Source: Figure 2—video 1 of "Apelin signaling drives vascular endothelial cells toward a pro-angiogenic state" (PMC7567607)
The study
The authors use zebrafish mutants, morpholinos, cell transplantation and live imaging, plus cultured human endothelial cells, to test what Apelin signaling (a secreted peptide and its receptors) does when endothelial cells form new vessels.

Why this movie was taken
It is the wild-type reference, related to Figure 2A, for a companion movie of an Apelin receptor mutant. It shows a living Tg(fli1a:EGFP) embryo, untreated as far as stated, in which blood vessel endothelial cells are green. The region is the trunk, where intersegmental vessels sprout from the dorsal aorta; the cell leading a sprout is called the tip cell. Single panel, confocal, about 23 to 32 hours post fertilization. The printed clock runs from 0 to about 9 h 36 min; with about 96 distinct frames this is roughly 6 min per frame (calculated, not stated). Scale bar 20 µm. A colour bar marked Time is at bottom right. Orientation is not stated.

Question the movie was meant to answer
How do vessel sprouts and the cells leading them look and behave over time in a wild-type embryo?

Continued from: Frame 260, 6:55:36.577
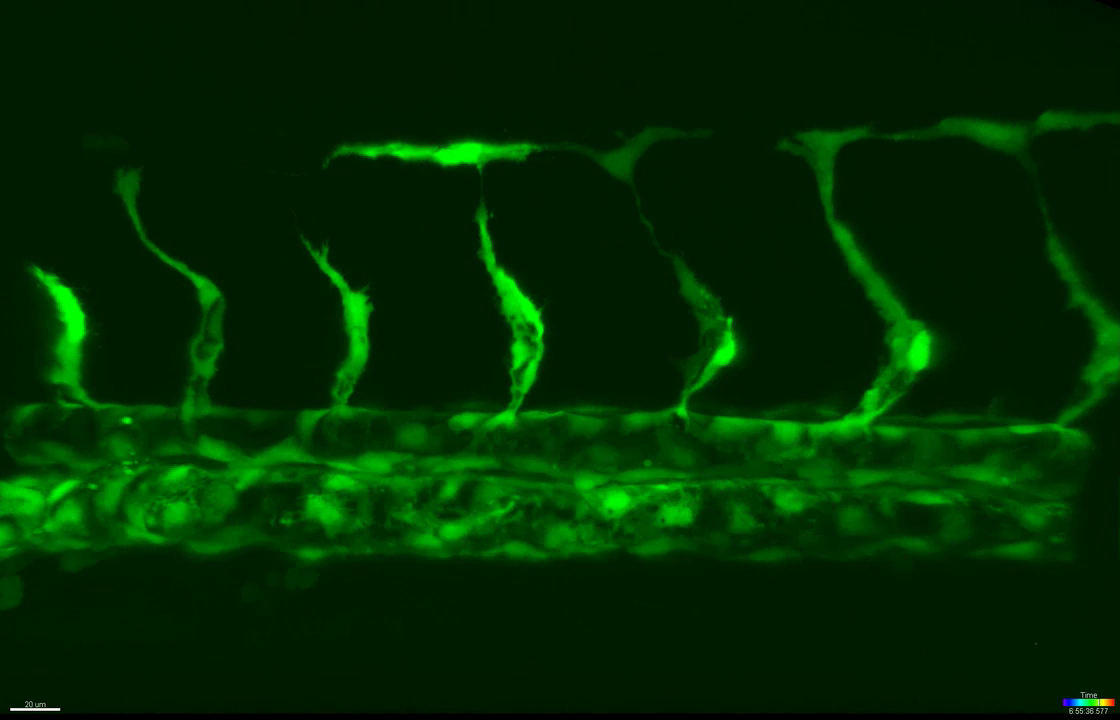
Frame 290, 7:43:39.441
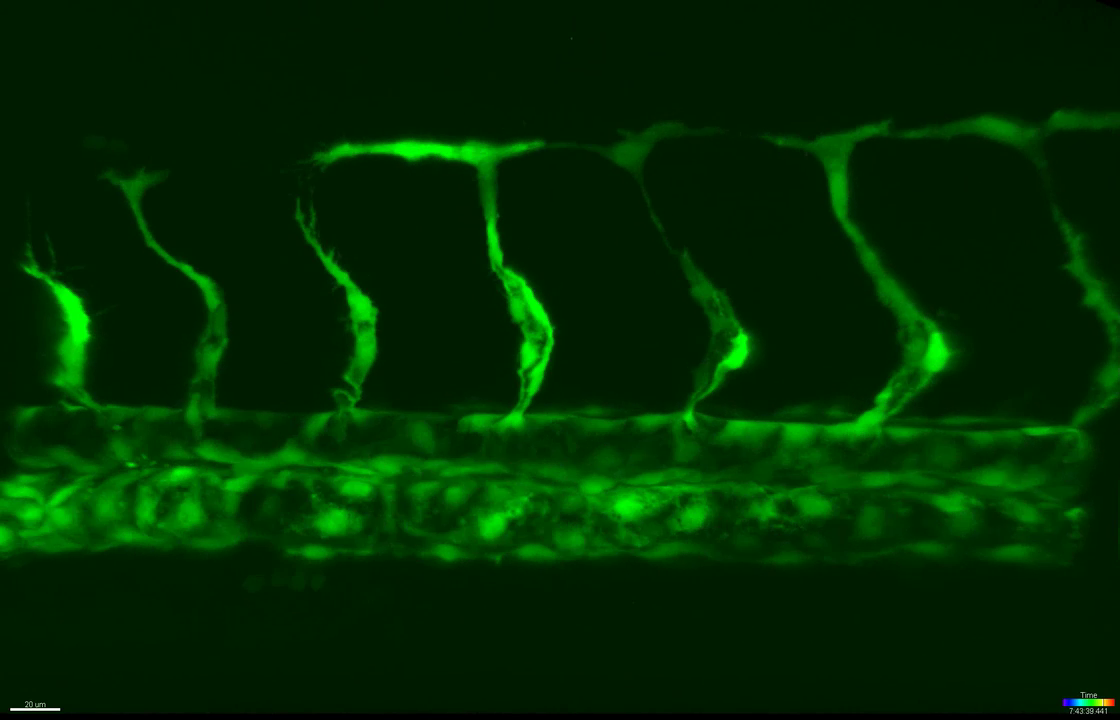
The brightest sprout's lead and rear cells have restored a robust connection. Within roughly the first 20 minutes the hair-thin strand became a continuous shaft several micrometres wide, so the earlier separation was transient. The rear cell probably advanced about 15 to 20 µm along the strand, though cytoplasm flowing back from the lead cell could also contribute. The lead cell's thickest part, probably its body and nucleus, shifted into the outward arm. The two-tone sprout's link stayed thread-thin, so rear cells do not catch up in step.

The anastomotic vessel is extending in both directions. The two-tone leader's arm and its unpaired neighbour's arm roughly halved their gap, to about 15 µm. Among the short sprouts, the climbing one stopped and spread into a T about 25 µm wide, and the next rose about 15 to 20 µm, so that its filopodia now mingle with those hanging from the bright arm. The endmost sent out filopodia of up to about 25 to 30 µm while its body held still.

Spaces deeper in the sprouts are lasting better than the bend opening did earlier. The basal stretch of the brightest sprout now shows a dark core between bright walls, and the one beside the longest sprout keeps its basal space; the climbing sprout's spaces narrowed but did not close. From other work, lumens here are at first unstable and can collapse and refill (PMC4610218), so early lumen is a fair but unproven reading.

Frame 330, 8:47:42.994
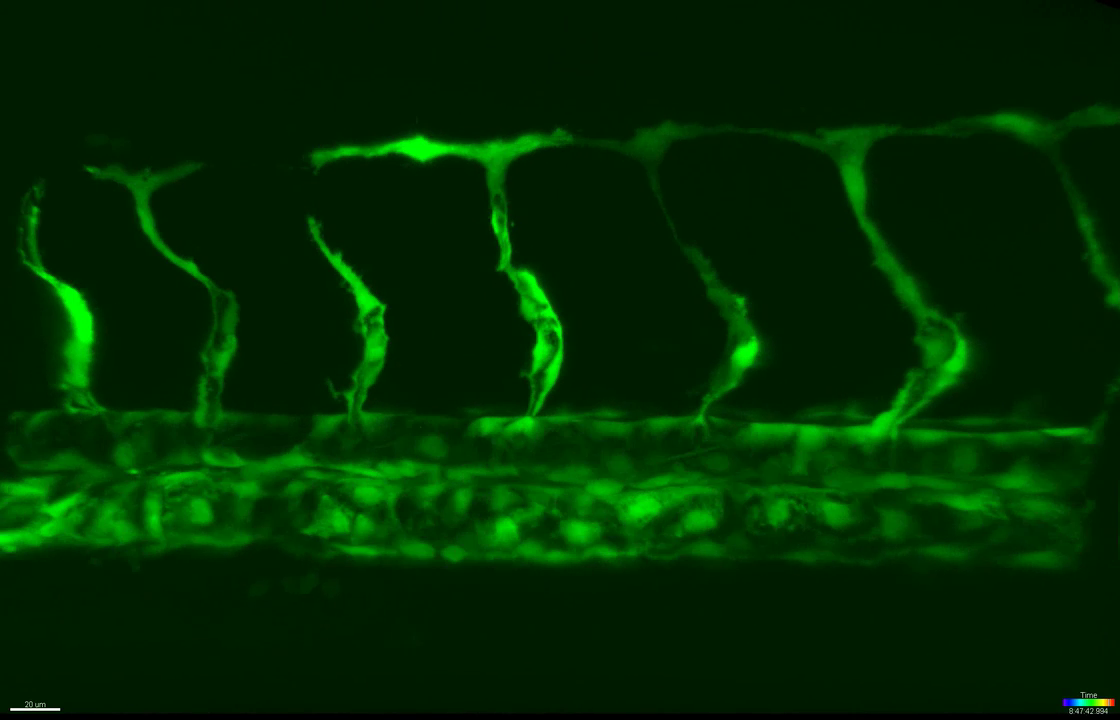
The dorsal longitudinal anastomotic vessel is closing its last visible gap among the advanced sprouts: the two-tone leader's arm and its neighbour's arm now form one thin, continuous line. The gap was still open at about 8:30, so the contact is recent, and its junctions remain unseen. The longest sprout's once thread-like shaft has also thickened, whereas the two-tone link remains hair-thin.

Several sprouts may be hollowing from the aorta upward. In the brightest sprout, the dark core between bright walls now runs along almost the whole basal stretch, and long dark spaces appeared in its upper shaft and persisted for roughly the last half hour. The sprout beside the longest kept its basal space. The climbing short sprout's spaces reopened, larger, from about 8:15, although it has joined no neighbour, so this opening does not require a finished anastomosis. Elongated, lasting spaces next to the aorta fit early lumen better than the earlier transient openings did, but vacuoles or gaps between cells remain possible.

The younger sprouts diverge. The endmost surged about 30 µm, its body filling in along the path its filopodia had probed. The next widened its T to about 45 µm. The third's filopodia, which had met those of the bright arm, withdrew, leaving a blunt tip roughly 15 to 20 µm away, so touching alone did not secure joining.

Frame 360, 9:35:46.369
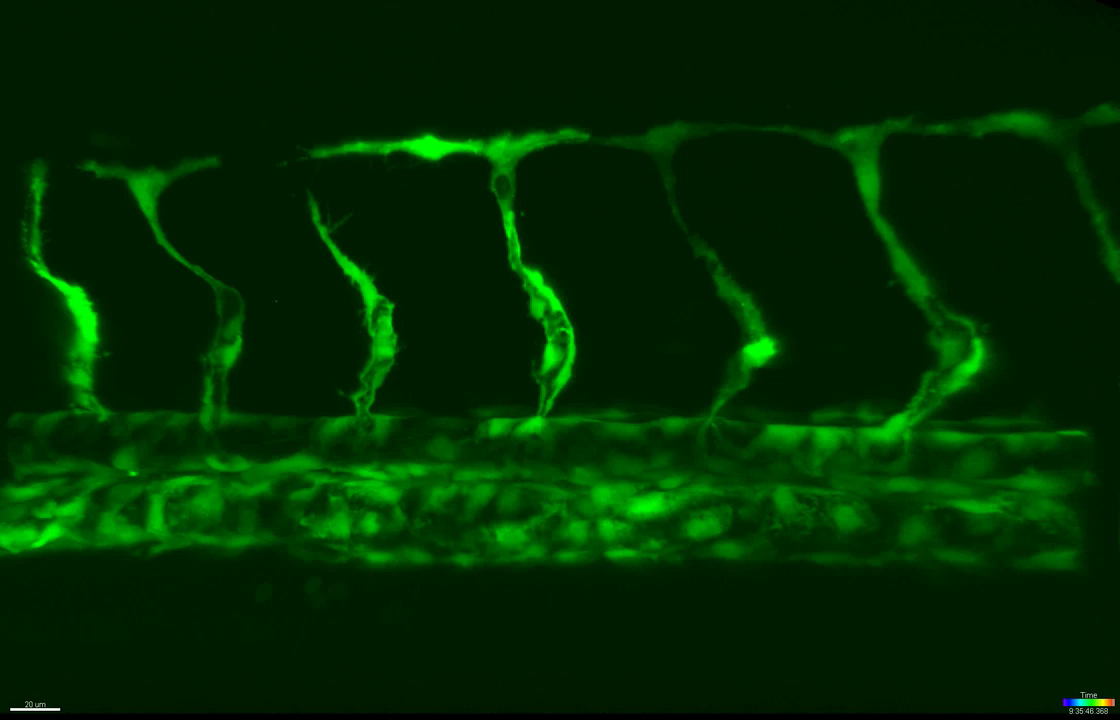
The joined part of the dorsal longitudinal anastomotic vessel is holding while younger sprouts grow toward it. The line linking the advanced sprouts stayed continuous at every join, which supports stable contact. The next-youngest sprout widened its T to about 55 µm, approaching the bright arm as that arm sent out fine processes. The third sprout regained about 10 µm but remains roughly 10 to 15 µm short of the arm, while the endmost filled in its dim upper shaft and reached its neighbour's arm height. The sequence of climbing, then spreading at a shared level, thus repeats in the segment that has formed a T.

In the two-tone sprout, the bright rear cell compacted into a bulging mass at the bend, possibly rounding before division or contracting; no division is visible there. The link above it stayed thin.

The hollow look is steadiest near the aorta. The brightest sprout's basal dark core and the basal space beside the longest sprout persisted, and in the next-youngest sprout a dark space widened at the bend above a paler, two-walled base, all consistent with early lumen. The brightest sprout's upper-shaft spaces instead gave way late to one oval space near the anastomosis above a narrow, solid-looking shaft, so any lumen there was unstable.

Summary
Endothelial cells sprout from the dorsal aorta, climb between somites, probably divide on the way, and join dorsally, so separate intersegmental sprouts become linked in the dorsal longitudinal anastomotic vessel. At 0:00 one unjoined sprout, about 35 to 85 µm long, rose per segment, more advanced toward one end, probably anterior. At 0:48 the brightest sprout's leading cell rounded into two masses split by a cleft, probably dividing, then re-extended; the endmost short sprout showed a similar but less clear sequence at 3:12 to 3:43. The longest sprout's lead cell spread sideways by 2:07, forming a T by 2:55; the brightest followed by 3:43 and others later, at a similar dorsal level. Joins appeared pair by pair: the brightest and two-tone sprouts from about 4:47, the longest and the process at the advanced end by 5:36, the longest and its other neighbour by 6:55, and the last advanced gap by 8:47. From about 5:04 to 6:55 shafts behind spreading lead cells thinned, sometimes to threads, then some thickened again. Dark, bright-walled spaces spread in the lower sprouts, possibly early lumen. Younger sprouts remained unjoined at 9:35. From other work, Vegfa and Dll4/Notch guide this process; the movie shows neither.

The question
Wild-type sprouts climb unevenly, led by cells with dynamic filopodia that can probably divide without losing the lead, then turn sideways at a shared level and meet their neighbours. Frames at 0:00 and 2:55 show climbing and the first T; 0:48 shows the probable division; 5:19 and 6:55 show thinned shafts and bridging; 9:35 shows the joined line beside unjoined younger sprouts. The movie answers clearly for the shape, pace and protrusions of sprouts in this embryo, but only partly for individual cells: cytoplasmic EGFP hides boundaries, junctions and lumens. Images are about 16 minutes apart, so quick filopodial cycles and divisions are easily missed. One embryo cannot give the normal range, and nothing here tests Apelin, which needs the mutant comparison.

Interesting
1. Lead cells nearly detach: shafts thinned to threads in three sprouts, and the brightest sprout's strand became a robust shaft again within one image interval after 6:55. In that sprout the lead and rear cells may be sisters from the 0:48 division. Lateral tension may outpace rear-cell advance. Thinning is certain; tension, sister identity and separate cells are guesses. Test: mosaic membrane, nuclear and junction labels, with laser cuts of lateral arms to measure recoil.

2. One sprout was overtaken by younger neighbours: the third, beneath the brightest sprout's outward arm, mingled filopodia with that arm around 7:44, withdrew, and at 9:35 ended lower than both. The arm may repel it or deplete guidance cues, or it may simply be slow. The lag is clear; the cause is uncertain. Test: ablate the arm early and track the sprout in many embryos.

3. Dark spaces behaved differently by position: those at the bend and in the upper shaft of the brightest sprout came and went, while basal ones next to the aorta lasted, for about four hours in the sprout beside the longest with one brief narrowing, and appeared even in an unjoined short sprout. Lumen opening from the aorta would fit, and other work describes early lumens that collapse and refill (PMC4610218), but vacuoles or intercellular gaps remain possible; my confidence is moderate. Test: membrane and apical reporters plus tracer injected into the circulation.

